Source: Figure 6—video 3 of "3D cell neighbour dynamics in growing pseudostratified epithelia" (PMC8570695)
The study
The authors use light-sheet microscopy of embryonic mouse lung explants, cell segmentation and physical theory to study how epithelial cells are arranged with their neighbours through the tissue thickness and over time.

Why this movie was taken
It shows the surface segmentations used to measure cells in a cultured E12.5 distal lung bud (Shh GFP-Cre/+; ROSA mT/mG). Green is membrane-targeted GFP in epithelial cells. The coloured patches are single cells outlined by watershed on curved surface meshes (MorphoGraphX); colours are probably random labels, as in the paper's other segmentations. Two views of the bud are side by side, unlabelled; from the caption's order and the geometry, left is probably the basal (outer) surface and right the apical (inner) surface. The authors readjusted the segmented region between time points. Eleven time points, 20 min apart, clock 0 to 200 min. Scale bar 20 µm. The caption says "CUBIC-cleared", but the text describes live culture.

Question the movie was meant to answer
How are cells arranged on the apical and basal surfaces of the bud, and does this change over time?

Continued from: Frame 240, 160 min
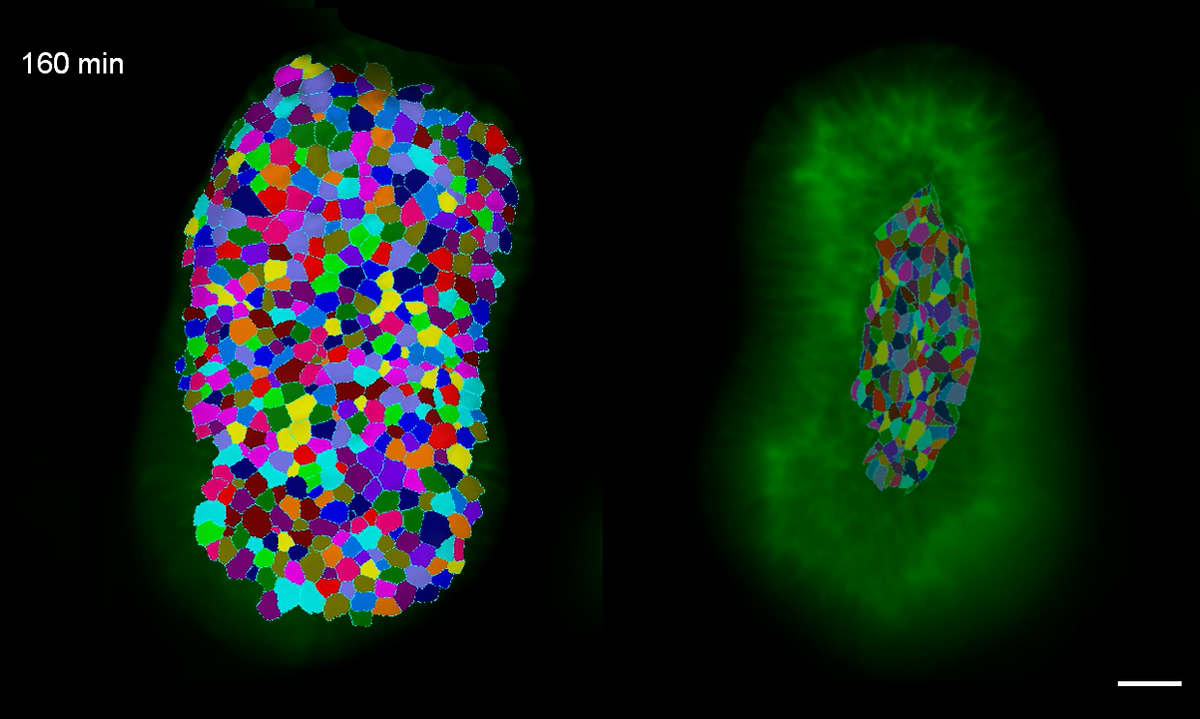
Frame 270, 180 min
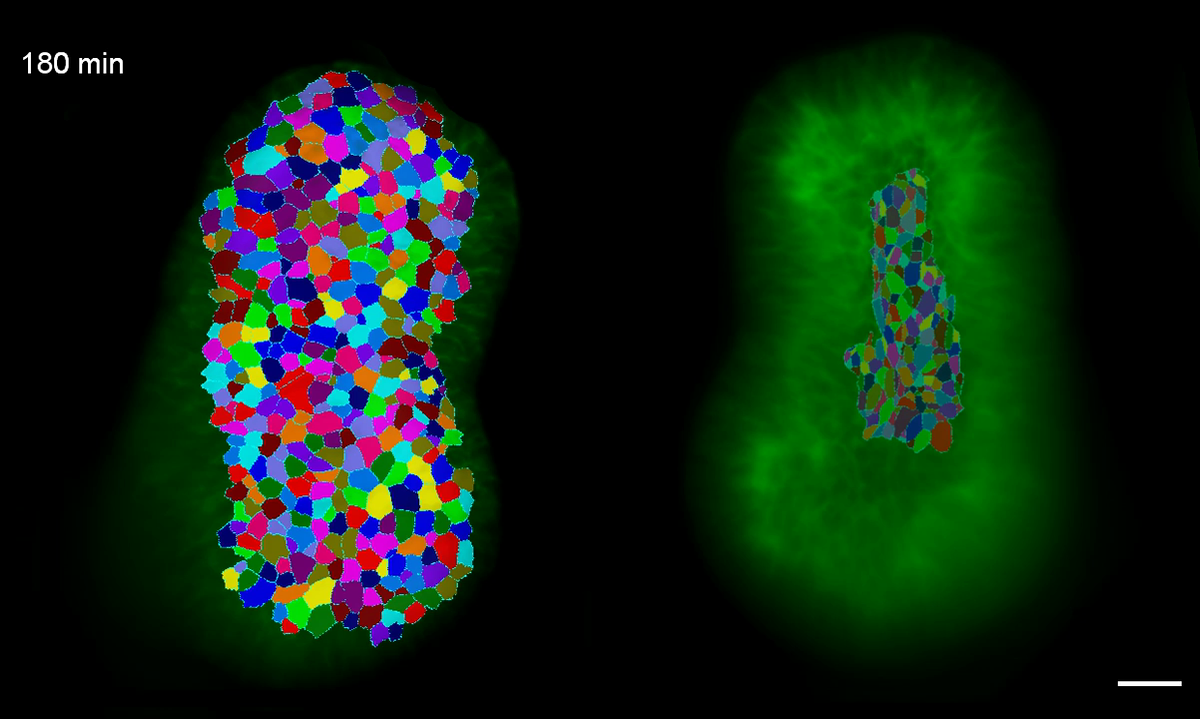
The epithelium keeps both packings at three hours while the bud itself changes shape. Membrane GFP curves inward along one flank, so the indentation is real rather than just a patch edge; a three-dimensional companion movie of what appears to be the same bud shows it lengthening and denting on the matching flank. This could be early branch shaping or bending, but nothing here reports the force responsible.

On the probable basal surface, faces are smaller through the whole waist (typically 29 µm²) than at the tip (38 µm²) or the other end (34 µm²). They are not clearly smaller on the indented side than on the opposite side at that level, and the middle already had smaller faces before the dent. Local inward curvature is therefore not shown to limit basal area. Broad and tiny neighbours still touch, so nuclear position probably contributes.

Facing the lumen, narrow faces remain aligned with the tube along most of the patch. The patch's small sideways lobe is not evidence of a new branch, since its edges depend on where cells were segmented. Neighbour exchanges still cannot be followed.

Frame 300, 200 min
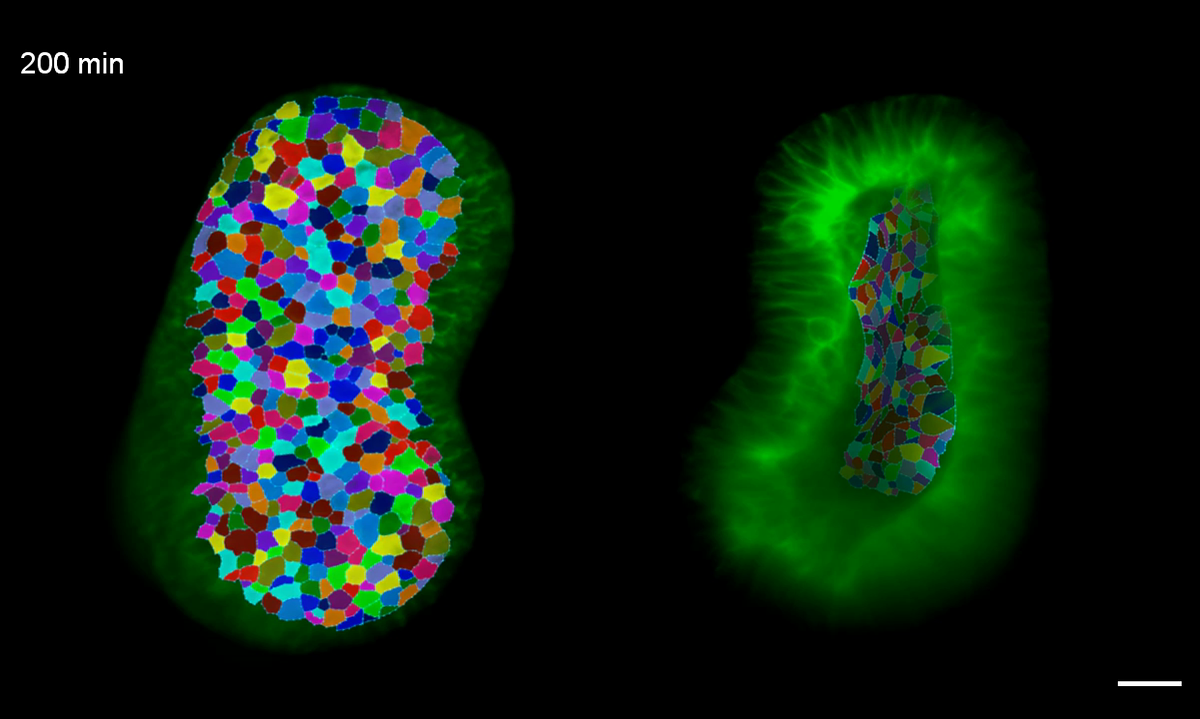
The epithelium ends the movie with both packings intact. Its pseudostratified wall is especially clear: radial membrane stripes fan around the tip and line the indented flank. The indentation appears in both views with opposite handedness, as expected if the bud is seen from outside for its basal surface and from the lumen side for its apical one. Along that flank, roundish outlines 8–9 µm across sit in the half of the wall nearer the lumen. This is where cells normally round up to divide, so at least one may be mitotic, though obliquely cut interphase cells remain possible.

Basal faces are broader toward the tip (typically 36 µm²) than through the waist and the other end (27–29 µm²), but large and tiny cells still touch. Overall shape probably sets a trend, with nuclear position adding cell-to-cell variation. Facing the lumen, narrow faces still dominate, most drawn out in the tip half, while several broad ones lie along the side opposite the indentation. The lumen has narrowed, most at the waist.

Over 200 min, the contrast between the two surfaces persists through repeated segmentations. That fits a stable overall organisation, perhaps with moving nuclei and neighbour exchange beneath it, but these relabelled patches cannot show individual exchanges.

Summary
The distal lung bud is a closed, pseudostratified tube: tall, thin epithelial cells span the wall from a probable basal surface to the lumen. Membrane GFP shows these cells as radial stripes, clearest at 0, 80, 120 and 200 min. Both surfaces remain tiled throughout, with no tear visible. The basal side carries compact polygons of mixed size, typically about 30 µm²; the lumen side carries mostly smaller or narrower faces, typically 10–15 µm², with a few broad ones, often drawn out along the tube from 20 min onward. The shorter inner perimeter probably explains the smaller apical faces, while nuclear position and perhaps mitotic rounding add variation between cells. Roundish outlines within the wall at 0, 20, 80, 100, 140 and 200 min may be dividing cells, but no division is seen.

The bud's outline changes too. It is a broad oval at first, shallowly waisted by 140 min and clearly indented on one flank by 180–200 min. A three-dimensional companion movie of what appears to be the same bud shows it growing about 18% longer over three hours at nearly constant width, so it lengthens and bends inward rather than slimming. The contrast between surfaces persists through this, although changes in segmented area do not measure growth.

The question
The movie answers this partly. It shows clearly that the two surfaces are packed differently: basal faces are compact, irregular polygons, whereas apical faces are generally smaller, more often elongated and more uneven in size. Both surfaces follow the same size rule at every time point: the smallest fifth of faces touch about four neighbours, the largest fifth about seven, and the average is just under six. From 20 to 200 min, typical basal area (29–33 µm²), the spread of basal sizes and the average neighbour number change little. The smaller basal faces at 0 min come with a smaller bud outline in that view, so they do not show growth.

Whether individual arrangements change is not answered. Labels and segmented regions change between time points, so no exchange can be followed, and the apical outlines at 140 min repeat those at 120 min. Persistent packing statistics could hide frequent exchanges. Linking apical to basal neighbours would also need segmentation through the wall.

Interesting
1. The bud lengthens and one flank turns inward by 180–200 min, with the lumen narrowing most at the waist. This could be early branch shaping, bending or altered tissue tension. I am confident of the indentation, because it appears in both views and in the three-dimensional companion, but not of its cause, and less sure of the lumen narrowing, since the section depth varies. Registered volumes with mesenchyme and smooth-muscle markers, then local ablation, would test it.

2. Basal faces are usually smaller halfway along the bud than at the rounded tip, already at 20, 40, 80 and 100 min and thus before the indentation. They are not clearly smaller on the indented side at 180 min, so concave curvature is not the simple cause. Rounded ends may spread the basal side, or nuclei in the middle may sit nearer the lumen. Confidence in the pattern is moderate, because it is weak at 0 and 60 min and the far end matches the middle at 140 and 200 min. Mapping cell area against curvature and nuclear depth would separate these explanations.

3. Apical faces align with the tube from 20 min onward, most strongly at 160 min, whereas basal faces do not. The alignment is as strong along the middle of the patch as on its steep sides, so viewing angle is not the main cause, and it is present while the lumen is still a wide oval. Uneven tension could orient them, or shear from lumen fluid, which modelling suggests could elongate cells in lung tubes (PMC8126414). Confidence is fairly high for the alignment and low for the cause. Measuring shapes on the curved surface, then changing lumen flow or pressure or inhibiting myosin, would test this.

